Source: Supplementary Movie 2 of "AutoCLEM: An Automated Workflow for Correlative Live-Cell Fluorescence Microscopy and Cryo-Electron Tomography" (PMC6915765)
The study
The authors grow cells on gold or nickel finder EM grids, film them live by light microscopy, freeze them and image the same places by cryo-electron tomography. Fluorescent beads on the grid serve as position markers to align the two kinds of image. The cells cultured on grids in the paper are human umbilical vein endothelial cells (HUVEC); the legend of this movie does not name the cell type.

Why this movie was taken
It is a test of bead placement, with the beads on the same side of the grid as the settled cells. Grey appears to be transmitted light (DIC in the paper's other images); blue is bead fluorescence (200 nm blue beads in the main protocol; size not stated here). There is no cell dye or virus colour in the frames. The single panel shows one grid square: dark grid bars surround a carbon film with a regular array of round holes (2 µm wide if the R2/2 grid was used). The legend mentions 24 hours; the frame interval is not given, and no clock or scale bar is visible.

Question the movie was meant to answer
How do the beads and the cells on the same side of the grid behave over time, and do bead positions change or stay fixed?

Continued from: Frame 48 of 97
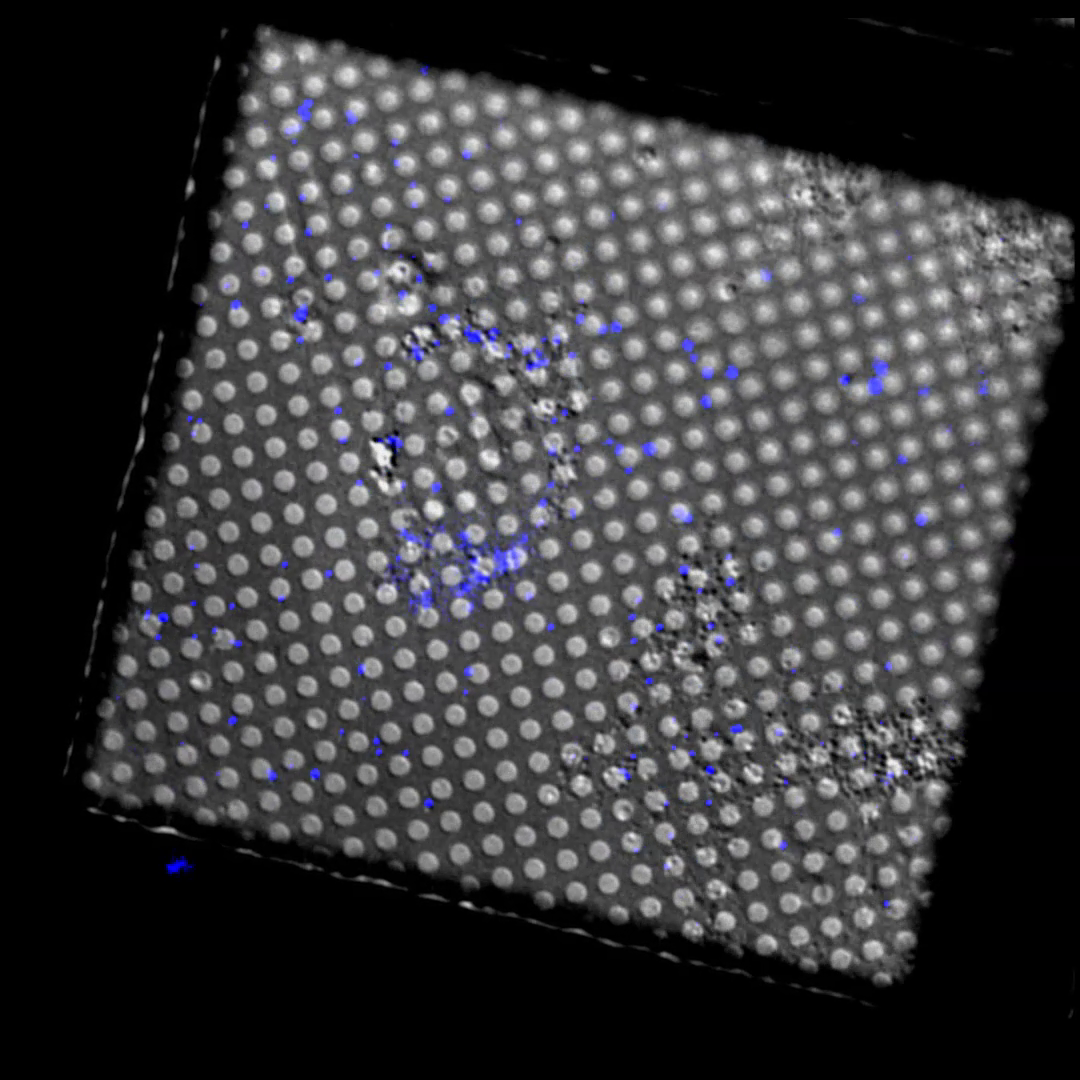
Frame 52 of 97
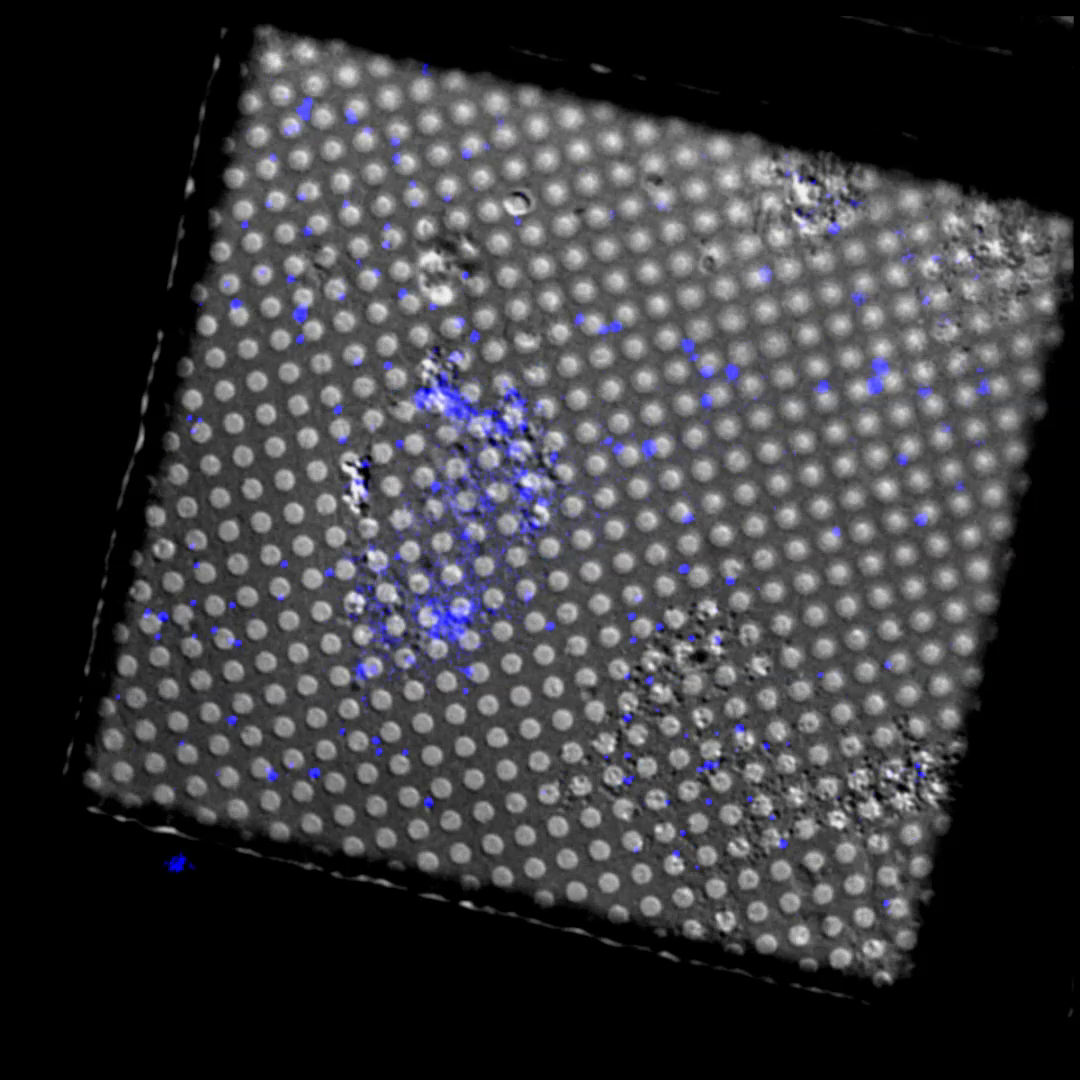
The newcomer keeps crawling inward by about two hole spacings at its rear and somewhat less at its front, while its carried beads redistribute through the cell body. Its front and rear clusters persist, but fine bead signal spreads first along one flank, then across much of the smooth zone in the last frame. The signal over the cell roughly doubles. Beads bound to the film across the square also look larger and slightly brighter in this frame, so part of the faint haze is an imaging change. The rest could be vesicles moving, flow over the cell surface, or beads above the smooth zone. The haze therefore does not show that the presumed nucleus has moved.

The refractile body moves along the cell's side with faint bead signal on it, leaving a neighbouring bead behind. The large cell's flank patch shifts off two beads, which stay put, as expected for carbon-bound markers. On apparently open film, the large clump holds, but the loose bead that left its side drifts more than half a spacing farther. The corner cell spreads onto the film, where a few beads now appear, so its return is no longer bead-free.

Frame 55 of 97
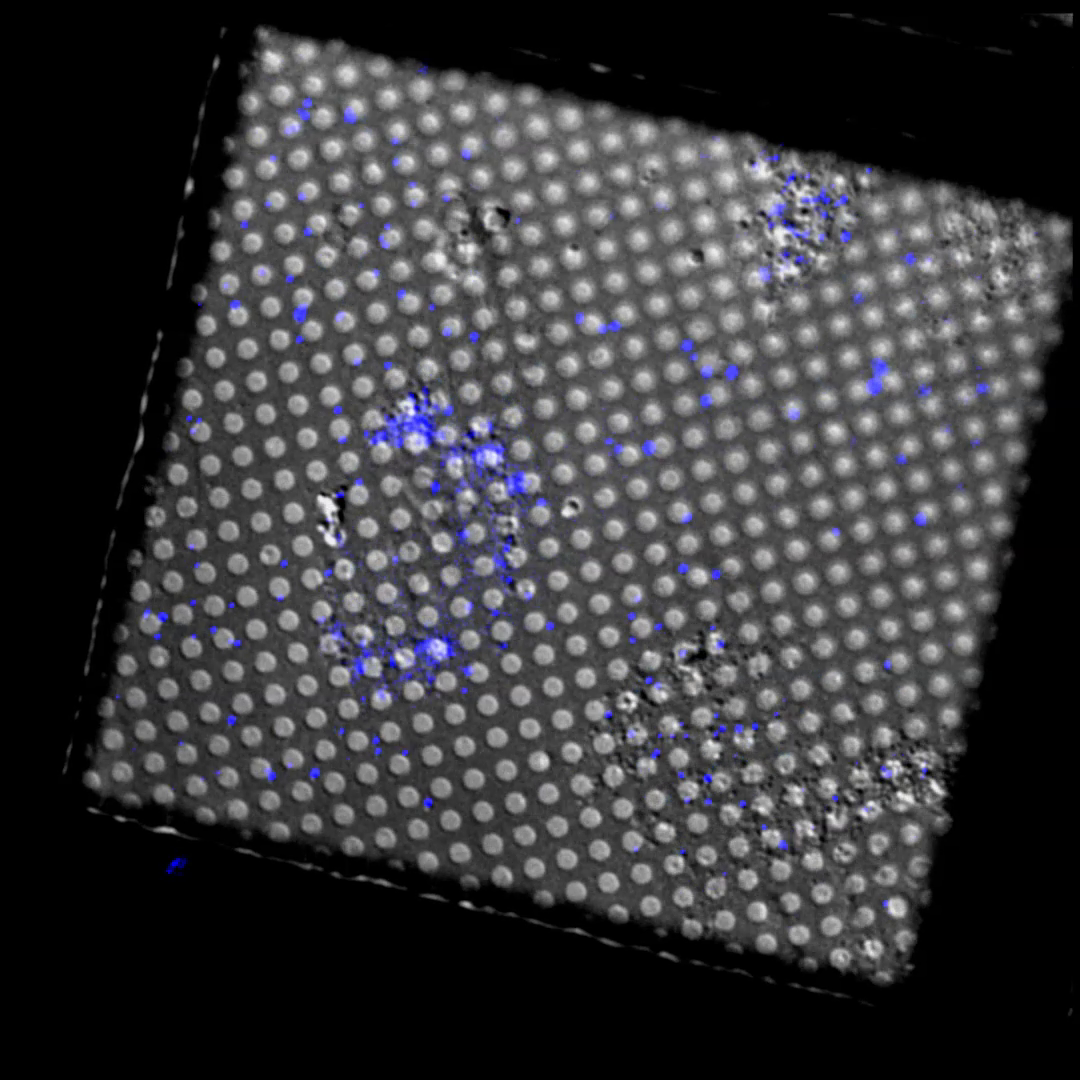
The newcomer continues to shift across the film, with its front and rear bead clusters, dense flank and refractile body all moving about one hole spacing in roughly the same direction. The bead signal over its interior thins by the next frame, leaving a smooth zone edged by granules again, so that haze did not mark a lasting redistribution and the nucleus reading stands as before.

A second bead-carrying cell region is advancing from the adjacent bar. Its granular patch enlarges while beads multiply within it, mostly in the last two frames, so it probably brings a load collected elsewhere. It reaches a bead on the film that stays in place. The corner region beside it loses most of its few beads.

The large clump holds, but the loose bead that left its side moves a little over a spacing farther, as a weakly bound bead under unseen lamellae might. No granular cell body is near enough to have touched it.

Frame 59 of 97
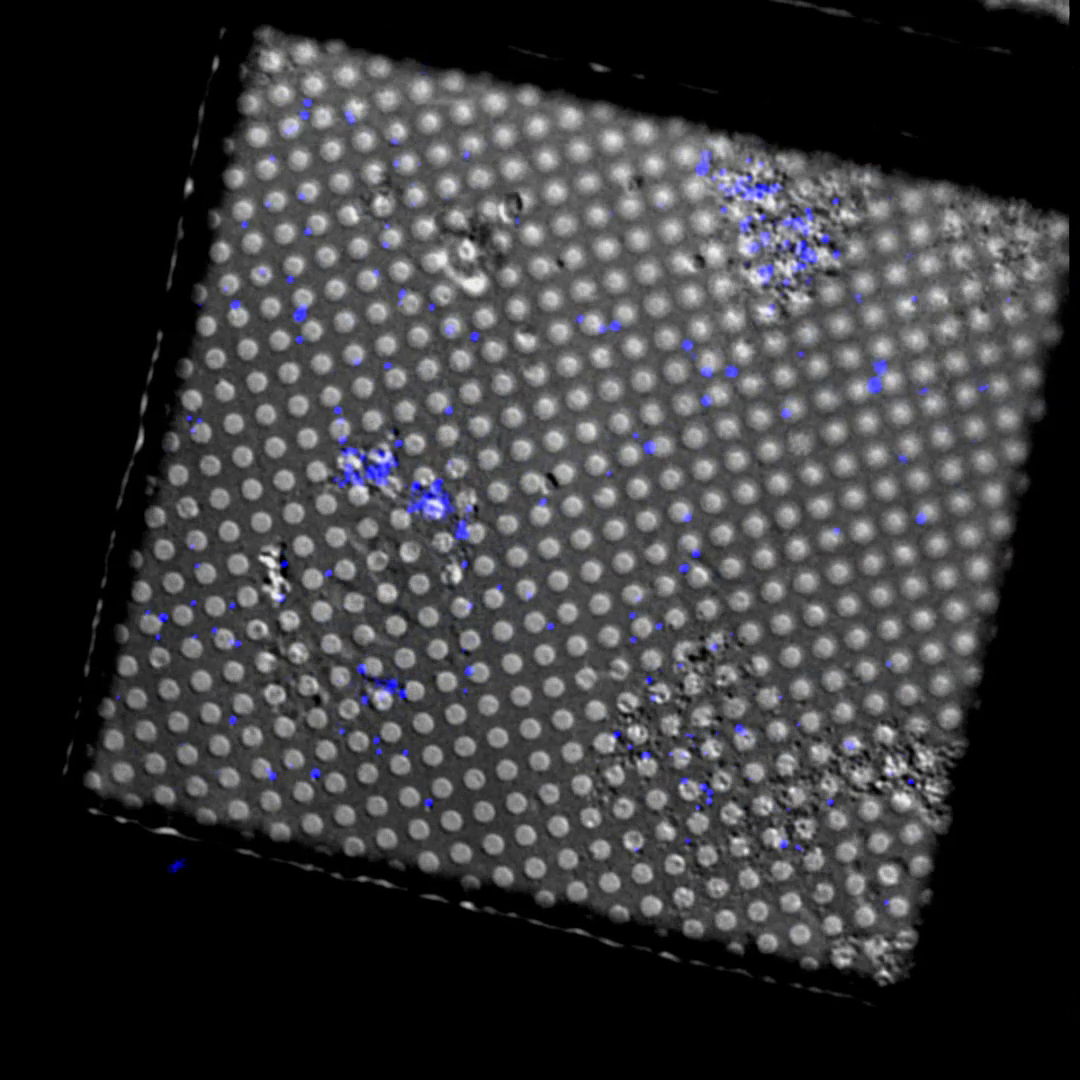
The newcomer translates nearly as a whole, moving about two hole spacings away from the large cell toward the opposite bar, with the refractile body and the bead clusters at both ends travelling along. A fine bead haze first widens along one flank, then clears abruptly together with much of one end cluster, leaving compact clumps. Beads bound to the film dim by nearly a third at the same step, so much of this loss is an imaging change; the cell's signal falls further, by about half, which leaves room for cargo that shifted in height or gathered into fewer places. Granular cytoplasm with few beads now occupies the cell's leading side, so organelles and bead cargo do not distribute alike. One bead beside the shrinking cluster stays put as the cluster moves off, supporting carbon attachment.

The second bead-carrying region spreads about two spacings along its bar, mostly in the last two frames, and a dense bead group follows into the new area, as cargo should. Granular cytoplasm also expands at the corner beyond the large cell, almost without beads. The large clump on open film holds.

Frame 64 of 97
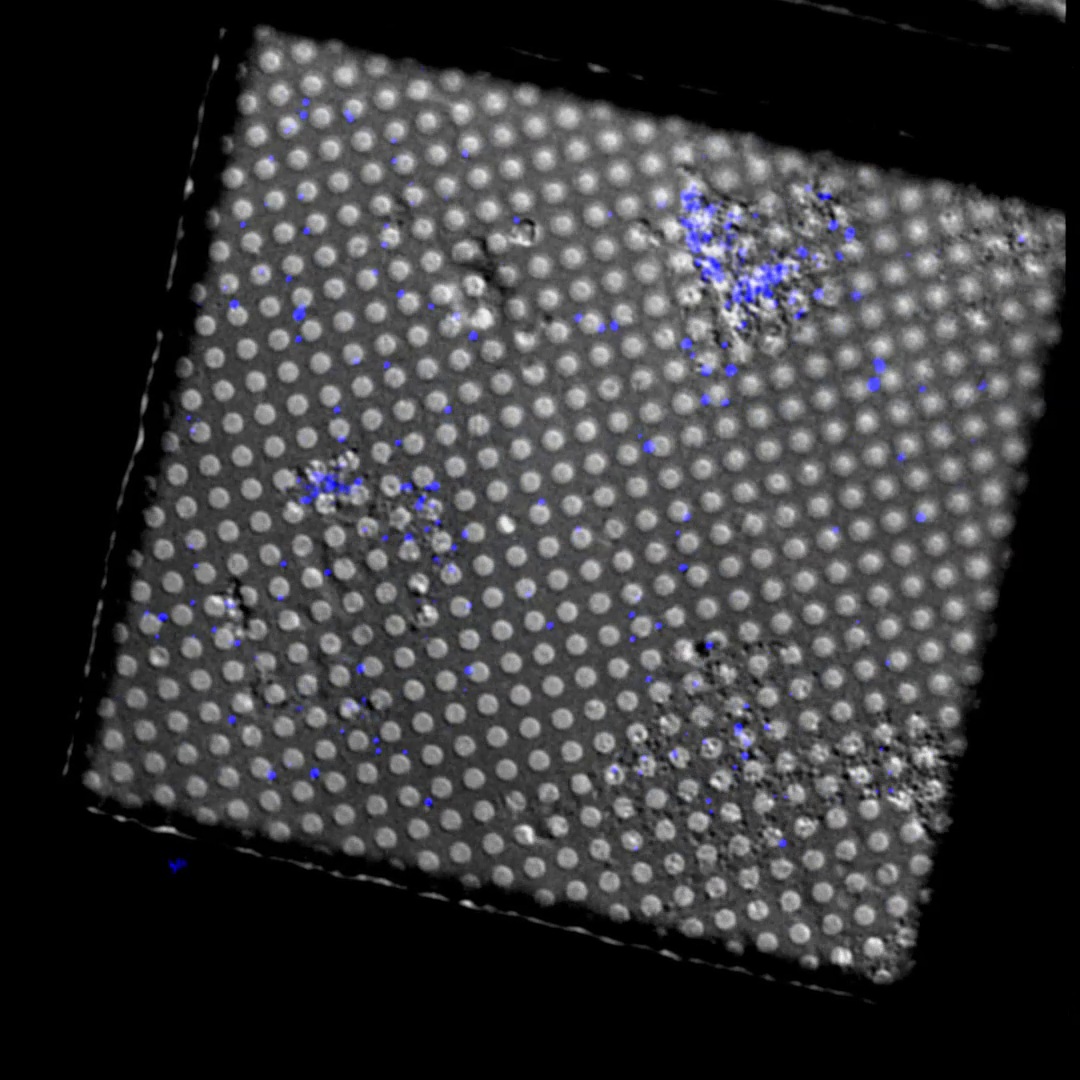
The second bead-carrying cell now crawls off its bar onto the film by about one hole spacing, and most of its beads gather along one flank and in a band behind its inner edge. Granular cytoplasm extends ahead of that band, so the load seems held within or on the cell body rather than pushed by its front.

Beyond the granular edge, the loose bead that had left the large clump's side travels nearly two more spacings and ends beside a small group whose members hold still, closer to this cell than before. An unseen thin lamella with rearward actin flow could have drawn it there. The bead was already drifting across open film before this cell came near, however, and it has not reached the granules, so this is not evidence of collection by this cell. It does show loosely and firmly stuck beads behaving differently within a few micrometres.

The newcomer drifts toward the opposite bar, its bead clusters by about one spacing and its refractile body by nearly two. One bead cluster travels compactly, its neighbour loosens, and the cluster at the far end largely disperses. The granular corner region beyond the large cell shrinks back, and the large clump holds.

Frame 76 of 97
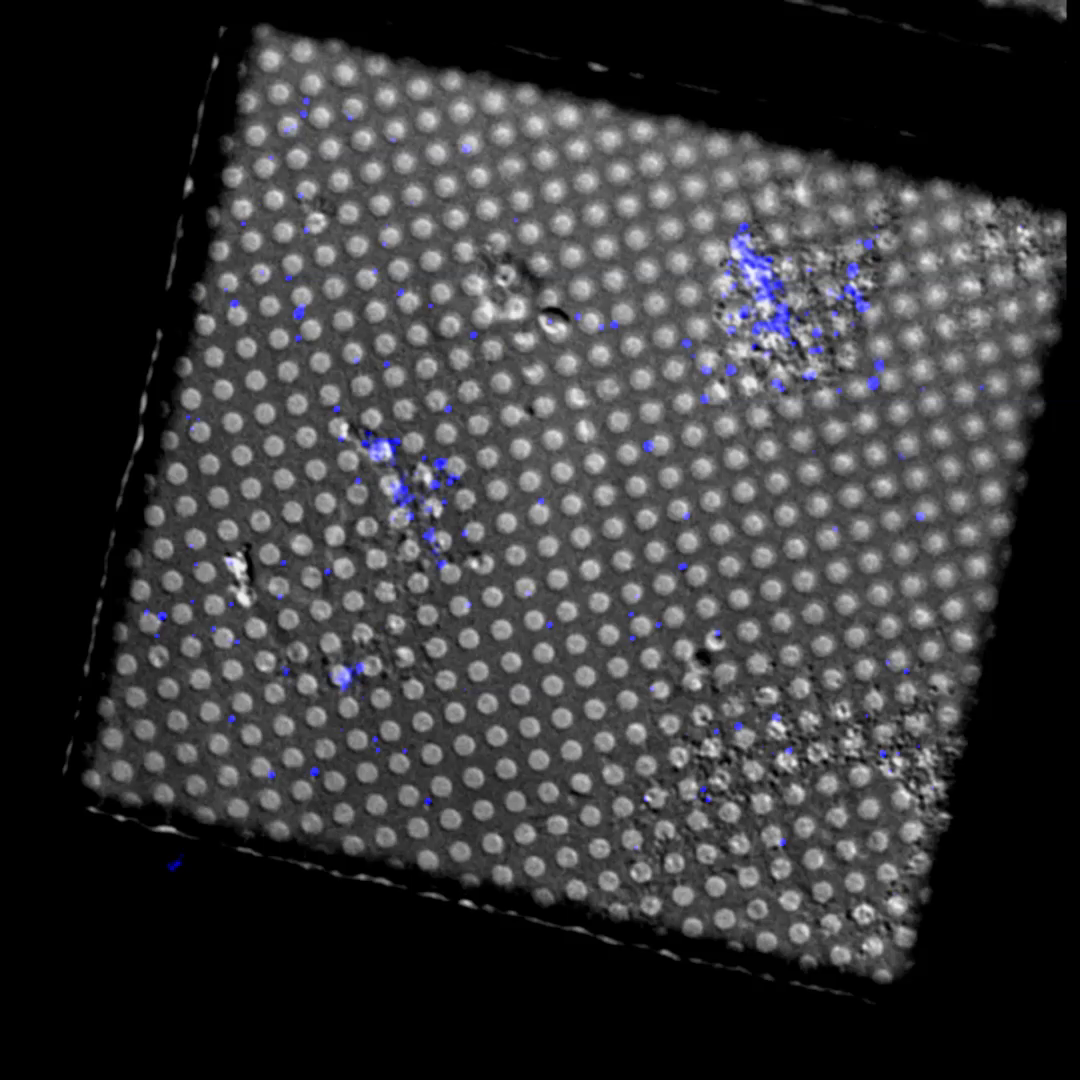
The newcomer reverses its drift and pulls inward again, away from the opposite bar, gathering its load as it goes. Its two neighbouring bead clusters draw together into a chain, mostly in the second half, and their outer end moves inward about two hole spacings. A separate clump forms at the far end of the cell and stays there, so the load is being sorted toward two sites. Vesicle transport or actin flow over the surface could do this.

The second bead-carrying cell withdraws one flank by about one and a half spacings and advances on its other side toward the large clump. Its dense beads follow, while the small group beside the withdrawing flank stays on the film, strengthening the fixed-bead reading. The large clump holds.

In the large cell, a central bead cluster abruptly scatters while its granules compact into a band. On apparently open film, a rounded refractile body, perhaps a vacuole or fragment on an unseen lamella, travels over two spacings and reaches three beads, which do not budge.

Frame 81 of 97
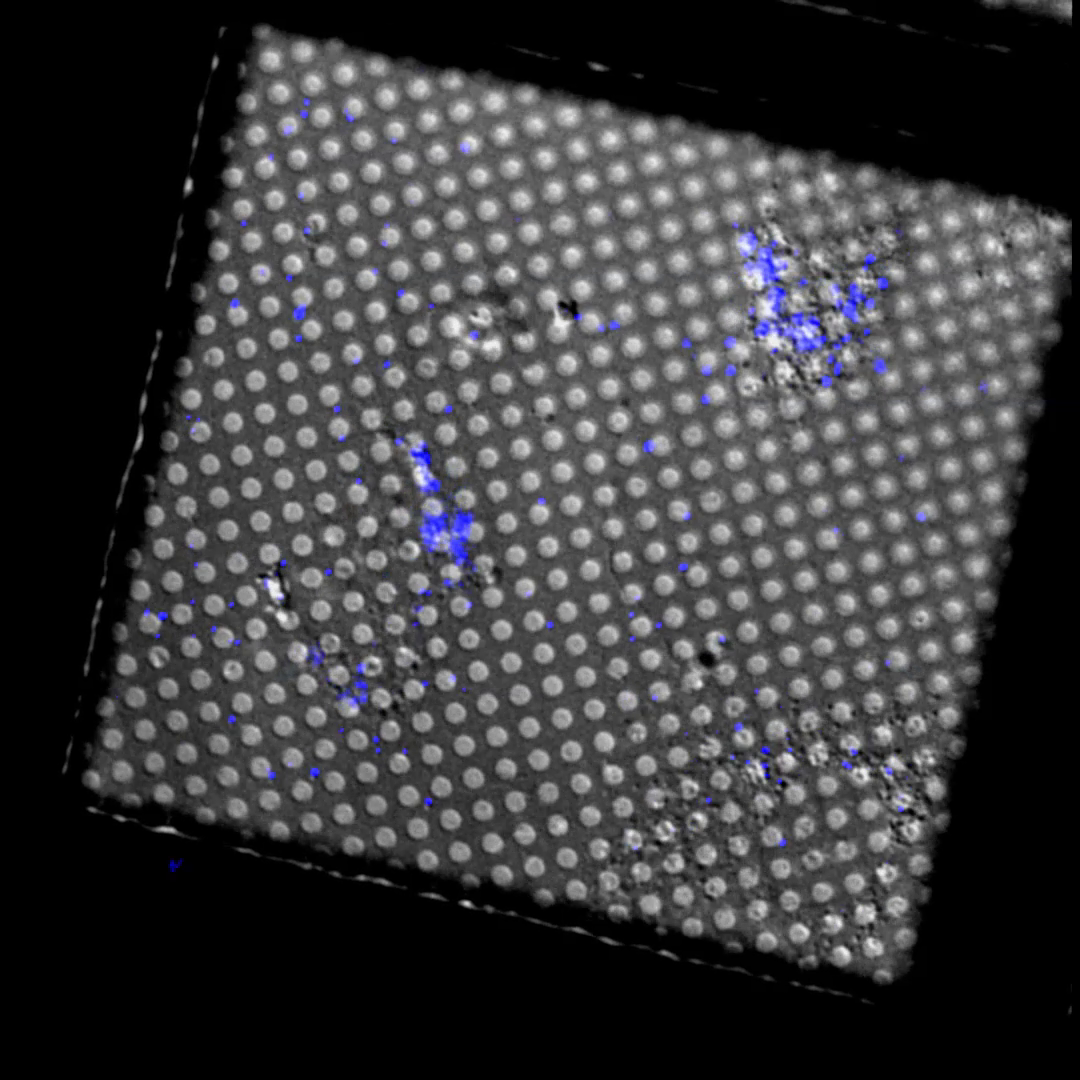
The newcomer keeps pulling its load inward, and the bead chain contracts as it goes. The chain's outer end moves almost two hole spacings and its inner end condenses into a dense clump, while the refractile body advances about one spacing in the same direction. Actomyosin contraction or convergent surface flow could produce this. The far-end clump loosens into smaller groups, so that site is not the stable store I suggested. Single beads on the vacated film stay put.

The second bead-carrying cell withdraws its flank by about another spacing, taking its dense beads and leaving the small group behind. Beads also gather toward its inner edge. On its other side, the long-stable large clump loses one lobe, probably dislodged or collected by the cell, so long stability does not guarantee permanent attachment.

On apparently open film, a vacuole-like patch shifts about one spacing over a bead that does not move, further support for an unseen thin cell there. Granular cytoplasm at the corner beyond the bead-carrying cell thins out.

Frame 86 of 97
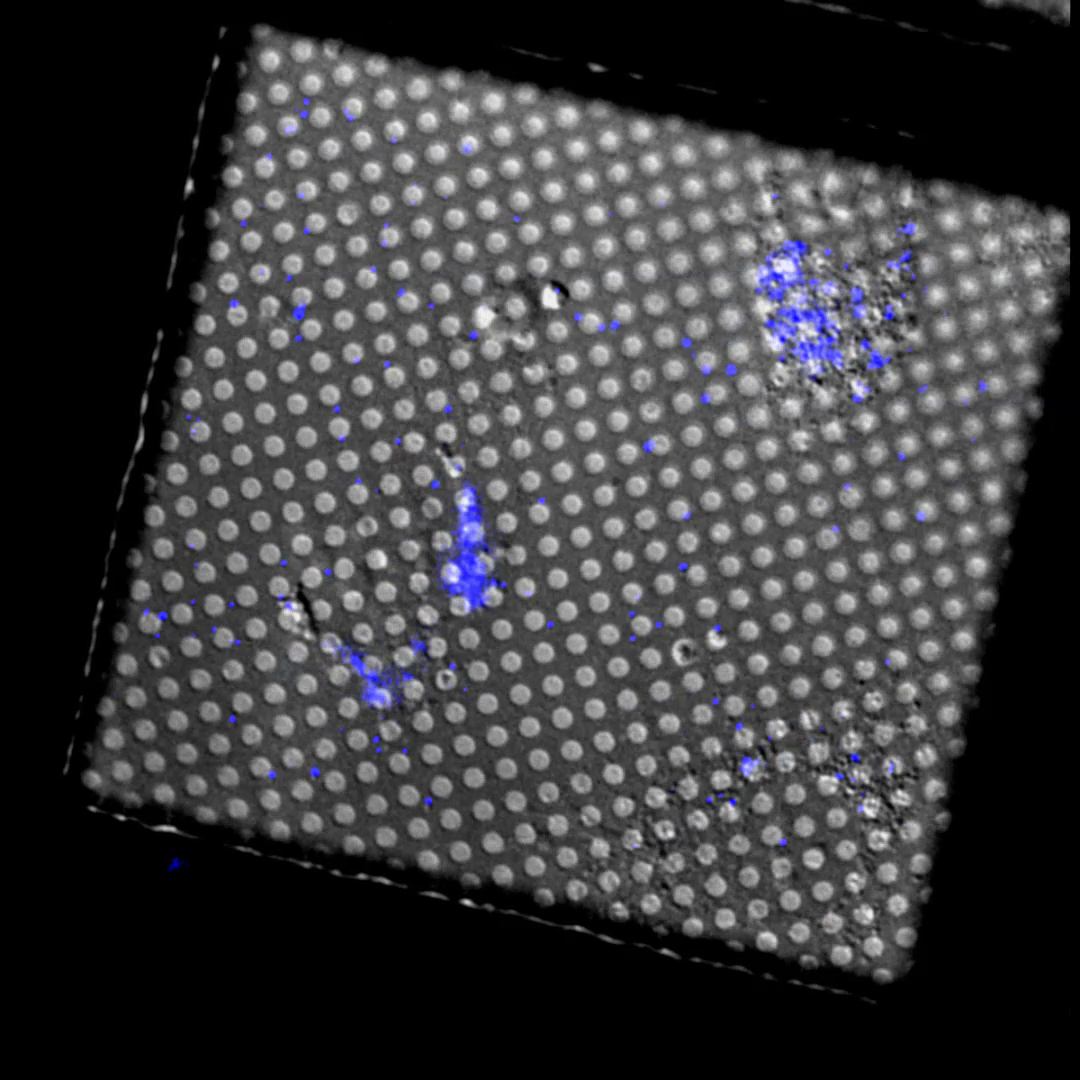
The newcomer keeps contracting along its path and packs its bead load tighter. Its chain and inner clump fuse early into one continuous mass, whose outer end moves inward nearly two hole spacings. A thin refractile strand now trails behind it, probably a retracting tail, beside a bead left on the vacated film. The loosened far-end groups condense again into a clump and connecting streak, so the cargo reversibly disperses and regathers. Actomyosin contraction moving internal vesicles or surface-bound beads would explain this better than permanent storage at one site.

The second bead-carrying cell draws its loaded flank inward by up to a spacing, and its beads, first along the flanks, merge into a broad mass within the cell. One bead at the withdrawing margin disappears at once, perhaps collected, while four neighbours stay fixed.

The large cell also gathers several scattered beads into a compact cluster. On apparently open film, vacuole-like bodies shift and become more refractile beside unmoved beads, in keeping with an active thin cell over carbon-bound markers.

